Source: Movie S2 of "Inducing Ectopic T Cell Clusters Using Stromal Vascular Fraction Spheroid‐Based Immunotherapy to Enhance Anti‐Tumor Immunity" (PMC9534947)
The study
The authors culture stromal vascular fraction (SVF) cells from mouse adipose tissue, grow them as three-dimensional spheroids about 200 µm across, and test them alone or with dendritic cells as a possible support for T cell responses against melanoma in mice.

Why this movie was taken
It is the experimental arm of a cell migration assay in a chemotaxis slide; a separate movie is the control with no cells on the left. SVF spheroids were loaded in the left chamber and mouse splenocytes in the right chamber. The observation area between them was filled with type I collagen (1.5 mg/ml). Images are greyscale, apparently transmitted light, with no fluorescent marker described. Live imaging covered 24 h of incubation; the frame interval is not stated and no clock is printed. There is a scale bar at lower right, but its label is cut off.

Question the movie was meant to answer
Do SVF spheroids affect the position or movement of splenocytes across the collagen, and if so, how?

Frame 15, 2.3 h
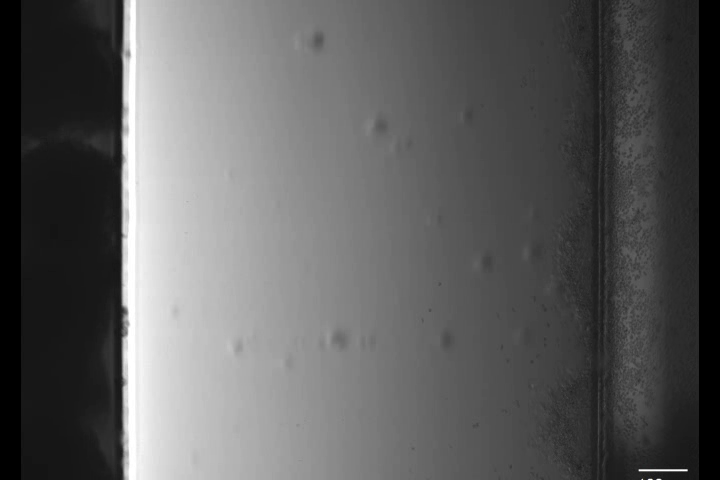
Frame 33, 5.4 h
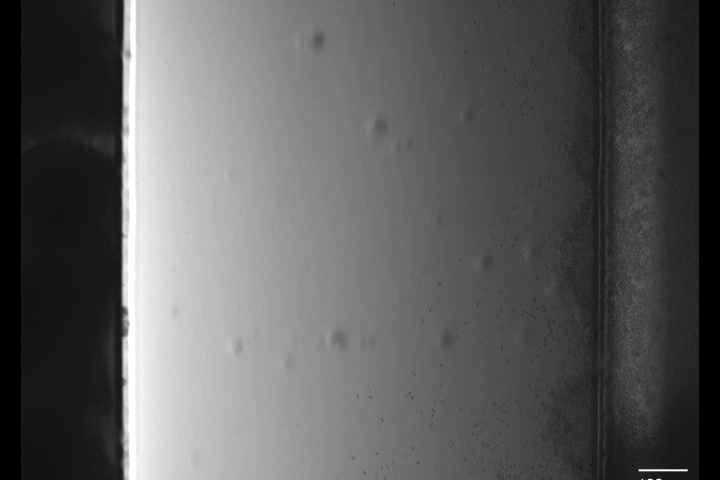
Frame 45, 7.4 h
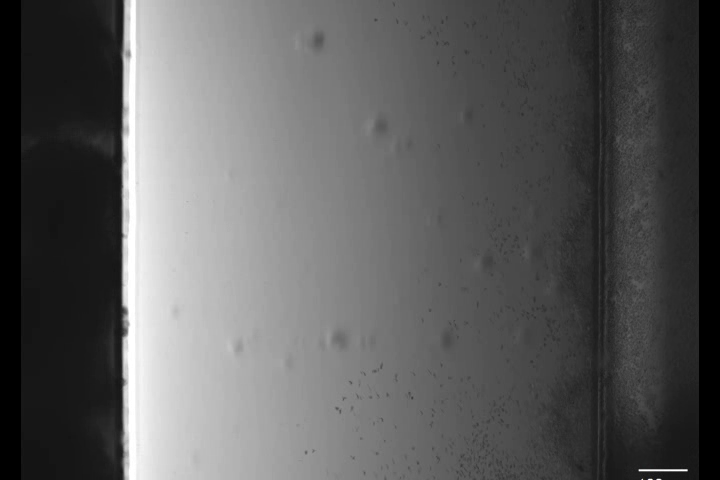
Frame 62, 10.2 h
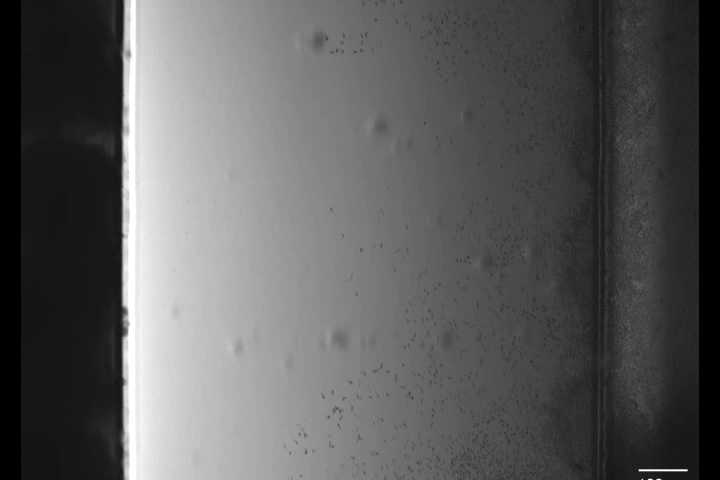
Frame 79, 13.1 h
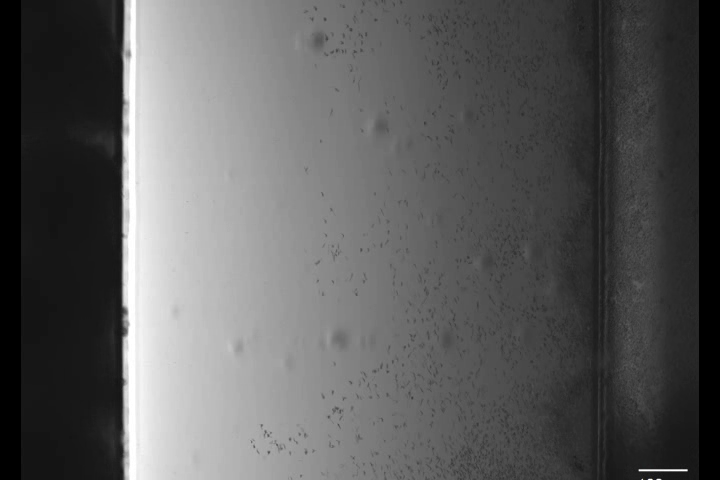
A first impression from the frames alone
Splenocyte movement mostly looks like increased motility, with only weak bias toward the spheroids. Seen (earlier measurements): linked steps are about 2 µm per minute if the scale bar is 100 µm, and only 53% point toward the SVF side. Late in the movie it is just under half. Yet the gel gains about 2,900 marks, against about 220 in the spheroid-free control. Inference: the main effect may be chemokinesis, survival or release from the crowd, and crowding at one side then produces net spread. This is a different mechanism from chemotaxis, although both fill the gel. Unequal loading of the two movies is an alternative.

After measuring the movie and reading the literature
Spleen cells move more; attraction remains unproven
In the one movie with fat-derived cell spheroids, mouse spleen cells crawled through collagen while those in the one control movie barely moved, but the picture piles up past cell positions, so it cannot tell weak attraction from random wandering.

Direction and cause cannot be settled here: the files hold no unprojected frames, no uniform-medium control, no receptor block, no viability measure, and only one movie per arm.

Mouse splenocytes lay to the right of a collagen gel, fat-derived stromal spheroids to the left. The claim is that the cells mostly become more motile and fill the gel by wandering.

The movie is a running minimum projection. Dark marks stay: 99% persist 12 frames later. The control is built the same way and ends black. One crawling cell leaves many marks, so 2,900 marks are footprints, not cells.

The difference between arms survives. After frame 10 there are 3,703 new footprints with spheroids and 394 without. Consecutive footprints link into steps near 10 pixels in the experimental movie, whereas the control excess is wobble in place. Loading is visibly unequal, but band by band all 8 experimental bands (279-592 events) exceed all 8 control bands (0-61), including two control bands that started with more cell-covered area. Cell number alone does not explain it; an unhealthy or poorly filled control well could.

Direction is unresolved. Links are 53.6% leftward of 2,739, or 58.5% of 764 isolated links; I did not reproduce the late fall below half. Unbiased simulated walkers give 53-57%, because unmarked ground lies to the left. Unbiased walking also approximates mid and late spread, while a constant drift of one fifth of a step overshoots. Against my reading, the isolated links exceed the unbiased mean, and with ramped entry the early front (x 421) is ahead of every unbiased setting (447-501), though a bias of 0.1 that matches it overshoots later. Early attraction that fades, or a fast minority, stays possible. Weak bias matters: a forward index of 0.10 was counted as chemotaxis for HUVEC in the slide's own paper (PMC3118187).

So the first reader is right that the movie does not demonstrate strong chemotaxis and that motility is the large visible effect. 'Mostly chemokinesis' is inference.

The paper reports the contrast, calls it chemotaxis, and shows three crops with an arrow, without tracks or counts. The alternative is not new: T cells in a CCL19 gradient respond largely chemokinetically (PMC8033042), and stromal LPA raises T-cell motility without changing directionality in such a slide (PMC4755752). What remains is a caution about this assay. Unprojected frames and spheroids on both sides would settle it.

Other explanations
(a) Weak or early true chemotaxis as the main driver: about 30%. FOR: isolated-link excess, advanced early front, early links 59-62% left, CCL21 secreted by spheroids, CCL21 gradients guide naive T cells (PMC10562802). AGAINST: mid and late spread need no bias; all-link mirror-tested FI is only 0.07. Not separable in projected frames.
(b) Loading number alone: about 5%. FOR: main gel edge densely lined, control has one patch and an empty upper reservoir; cell-textured area 20,721 vs 13,811 px; events correlate with local load in both (r 0.68, 0.79). AGAINST: load-matched bands, 10-fold difference per loaded area.
(c) Sick, badly filled or otherwise different control well: about 25% as a contributor (overlaps with the others). Viability unmeasured; one well per arm.
(d) Projection: rejected as the cause of the difference (both movies share it); accepted as inflating counts and producing spurious leftward excess.
(e) Drift or flow: <5%; fixed debris stays, up/down balanced.
(f) Survival or release from the crowd: not separable from motility onset; the paper's Fig 7 lists SVF il7 for T cell survival.

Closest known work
Nearest: PMC8033042 (opened): human T cells in a CCL19 gradient show a biased random walk, largely chemokinetic, and endpoint assays read chemokinesis as chemotaxis. Same idea and pathway (CCR7); differs in defined chemokine, under-agar, human cells, real tracks.
PMC4755752 (opened): in the ibidi 3D slide with collagen, LPA (a product of FRC autotaxin) raises T-cell speed and displacement without changing directionality. Closest stromal precedent; LPA plus CCL21, not spheroids.
PMC3118187 (opened): the slide's own paper with -/-, +/- and +/+ controls; FMI 0.24 (HT-1080) and 0.10 (HUVEC) for chemotaxis, about 0 for +/+ with raised HT-1080 speed.
PMC10562802 (opened): CCL21 gives both chemokinesis and chemotaxis of naive T cells; supports rival (a).
PMC3447944 (abstract only): lymphocyte transit by random walks.
Left as new: only that this published SVF-spheroid 'chemotaxis' movie does not distinguish the two, and that it is a cumulative projection. No other SVF-spheroid splenocyte motility study appeared in my search.

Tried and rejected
Marks as cells: rejected, marks persist. Raw left fraction as evidence for or against bias: rejected, unbiased simulations give nearly the same. First mirror test (left 0.494 of 999 all links, 0.559 of 345 isolated) was asymmetric (only the mirror target had to be unmarked); the symmetric redo gives 0.543 of 1,286 and 0.588 of 427. Longer-lag links (2-5 frames) gave erratic left fractions 0.55, 0.38, 0.37, two of them against leftward bias; not trusted because of occlusion and the density gradient. Ring-darkening around starting cells: control contaminated by slow background change (control 0.31 vs main 0.36 at 8-20 px), not used. Single constant-bias walk with ramped entry: fits no setting both early and late.

